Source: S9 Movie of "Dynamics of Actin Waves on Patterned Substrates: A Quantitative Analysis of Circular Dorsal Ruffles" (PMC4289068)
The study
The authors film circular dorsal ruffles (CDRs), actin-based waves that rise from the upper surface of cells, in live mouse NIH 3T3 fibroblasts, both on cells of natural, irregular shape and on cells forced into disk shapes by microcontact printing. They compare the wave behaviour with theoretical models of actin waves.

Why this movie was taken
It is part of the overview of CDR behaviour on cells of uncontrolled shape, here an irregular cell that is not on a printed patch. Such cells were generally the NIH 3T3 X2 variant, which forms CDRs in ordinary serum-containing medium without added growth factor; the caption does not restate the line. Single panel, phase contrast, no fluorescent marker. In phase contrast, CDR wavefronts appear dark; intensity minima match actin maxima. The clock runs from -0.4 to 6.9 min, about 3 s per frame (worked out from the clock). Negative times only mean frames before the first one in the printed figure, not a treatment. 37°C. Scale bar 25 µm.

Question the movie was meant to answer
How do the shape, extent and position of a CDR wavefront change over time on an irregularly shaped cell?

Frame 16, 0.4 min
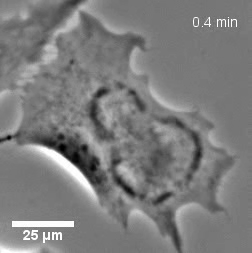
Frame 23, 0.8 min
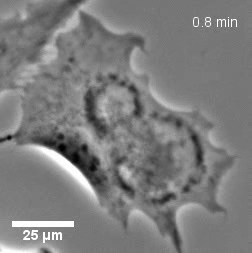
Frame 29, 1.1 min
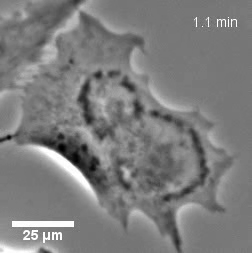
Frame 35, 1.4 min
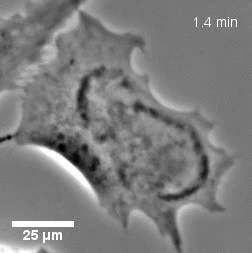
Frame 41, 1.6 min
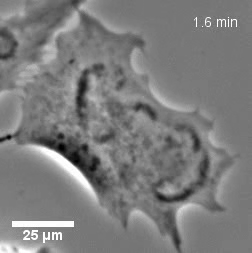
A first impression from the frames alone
The site where the front failed early becomes the place where the ruffle lasts longest. Seen: the margin-side flank breaks here by 0.3-0.4 min and opens a wide gap here again at about 1.6 min. From 4.6 min the lower ruffle moves into much the same strip of lamella, abuts the concave edge and stays as the last residue to 6.9 min. Inference: a fixed geometric block or permanently poor supply of actin at this site does not explain this easily. A temporary refractory state, or a change from repelling a moving front to trapping a stationary patch, fits better. It tempers the notes' idea that edge and nucleus simply suppress ruffling here.

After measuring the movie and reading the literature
Shrinking ruffle ends over one former gap
On one mouse fibroblast, a stretch beside a concave cell edge where an actin ruffle's front had vanished was covered again about 2.5 minutes later by the shrinking remains of that ruffle; this looks like ordinary off-centre closing, but the cause was not tested.

The first reader noticed that the ruffle's last remains rest where its front had failed. That holds for one of two gaps in one ring of one cell, and not for the earlier gap. No actin or Rac signal exists here, so every statement of cause is untested.

The ruffle divides, and its flank facing the concave edge breaks twice, at different places. The first break, at about 0.1-0.3 min, lies near the pinch between daughter rings. The second opens about 9 um further along at about 1.5 min, when the surviving front fragment sits on or beside the first site. Drift is under a pixel inside the cell and background is steady.

The late patch covers all of the second gap but only 29% of the first. In a strip along the edge, the first gap is empty 0.86 min and refills; the second is first empty about 2.5 min and covered from about 4 min. The exact times depend on threshold. A permanent block is therefore unlikely, as the reader argued.

The patch did not form there. It was a compact dark body at 3 min, 11 um from the edge, and drifted about 15 um to the margin by 4.5 min, fading slowly. The upper ring also collapsed to a patch, away from the margin, nearly gone by 5.9 min. Ordinary off-centre closure explains this best (about 70%). The source paper says closure often occurs away from the origin. Its recovery times, medians near 2-3 min, are compatible with the second gap, but they time successive ruffles, and the first gap refilled faster than the paper's one-minute minimum.

Evidence against this reading: the lower patch outlasts its sister by over a minute, comes closer to the edge than the 5-10 um at which ruffles usually reverse, and the upper residue also seems to cover a thinned part of its own edge-side flank. Some holding by the edge (about 20%) stays open. Edge trapping is already known, though as persistent fronts, not a fading patch.

The match does not repeat: 0 of 3 informative movies, by eye. In S11, S2 and S4 the remains end roughly 15-45 um from the break. S3 has no early break and S6 no closure.

The paper's only figure of this cell stops at 0.9 min. What is new is one description of a gap later covered, of low interest. Actin and Rac imaging over several rounds would test trapping.

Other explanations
Shares of the cause, exclusive of each other, with the best explanation at 70%:
1. The edge holds or traps the remains (stall or pinning), about 20%. For: contact under 1 um, outlasts the sister patch; trapping near edges is known. Against: it is a fading patch, not an oscillating front; it still creeps; about 2.4 min near the edge is short beside the pinned ruffles in print; the adjoining 9-11 um strip, on the same edge, stays empty.
2. The strip switches from repelling a front to trapping a patch (first reader's alternative), about 5%. For: gap then occupancy. Against: gap 1 refilled and the residue mostly misses it.
3. Permanent geometric block or permanent lack of actin, about 3%. Against: occupied, emptied, occupied again.
4. Imaging artefact, about 2%. Against: steady registration and background.

Separate open question, not part of these shares: whether the residue is still an active actin structure. It is diffuse and haloed; the S3 residue becomes a bright-haloed dome, and the paper reads halos as large height. S2 Fig shows actin in dark fronts, not in collapsed patches. I give about 30% that it is mainly a thick fold or fluid-filled body.

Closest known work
Nearest: PMC4289068 (source, opened). Same: re-firing of one site after minutes, closure with translocation, trapping near edges, division of this very ruffle. Differs: does not compare break site with final residue.
PMC5481797 (opened). Same cell types; ruffles reverse 5-10 um from the edge, contract and collapse, or are pinned at the boundary and live longer. Differs: no report of a failed segment later covered by the collapsing remains.
PMC3080874 (abstract only): curvature-driven ruffle waves. PMC8355319 (abstract only): ruffle closure into macropinosomes.
Left as new: only the single-cell description that one of two gaps was later covered by the remains.

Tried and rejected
Polar kymograph and automatic first-absence times round the lower lobe: contaminated by vesicle texture. Dark-pixel series in 13 x 13 px boxes: neighbouring fronts enter the boxes. Heavily smoothed occupancy rule: gave other gap times (gap 2 re-covered at 3.51 min, gap 1 not seen as empty until 2.51 min), because smoothing spreads neighbouring dark fronts; replaced by the edge-strip series, so the 2.5 min is threshold-dependent. Patch-to-cell area fraction (4%) is not a p value, because front and residue share a narrow corridor. Comparisons in other movies, and of the upper ring's break, are by eye.

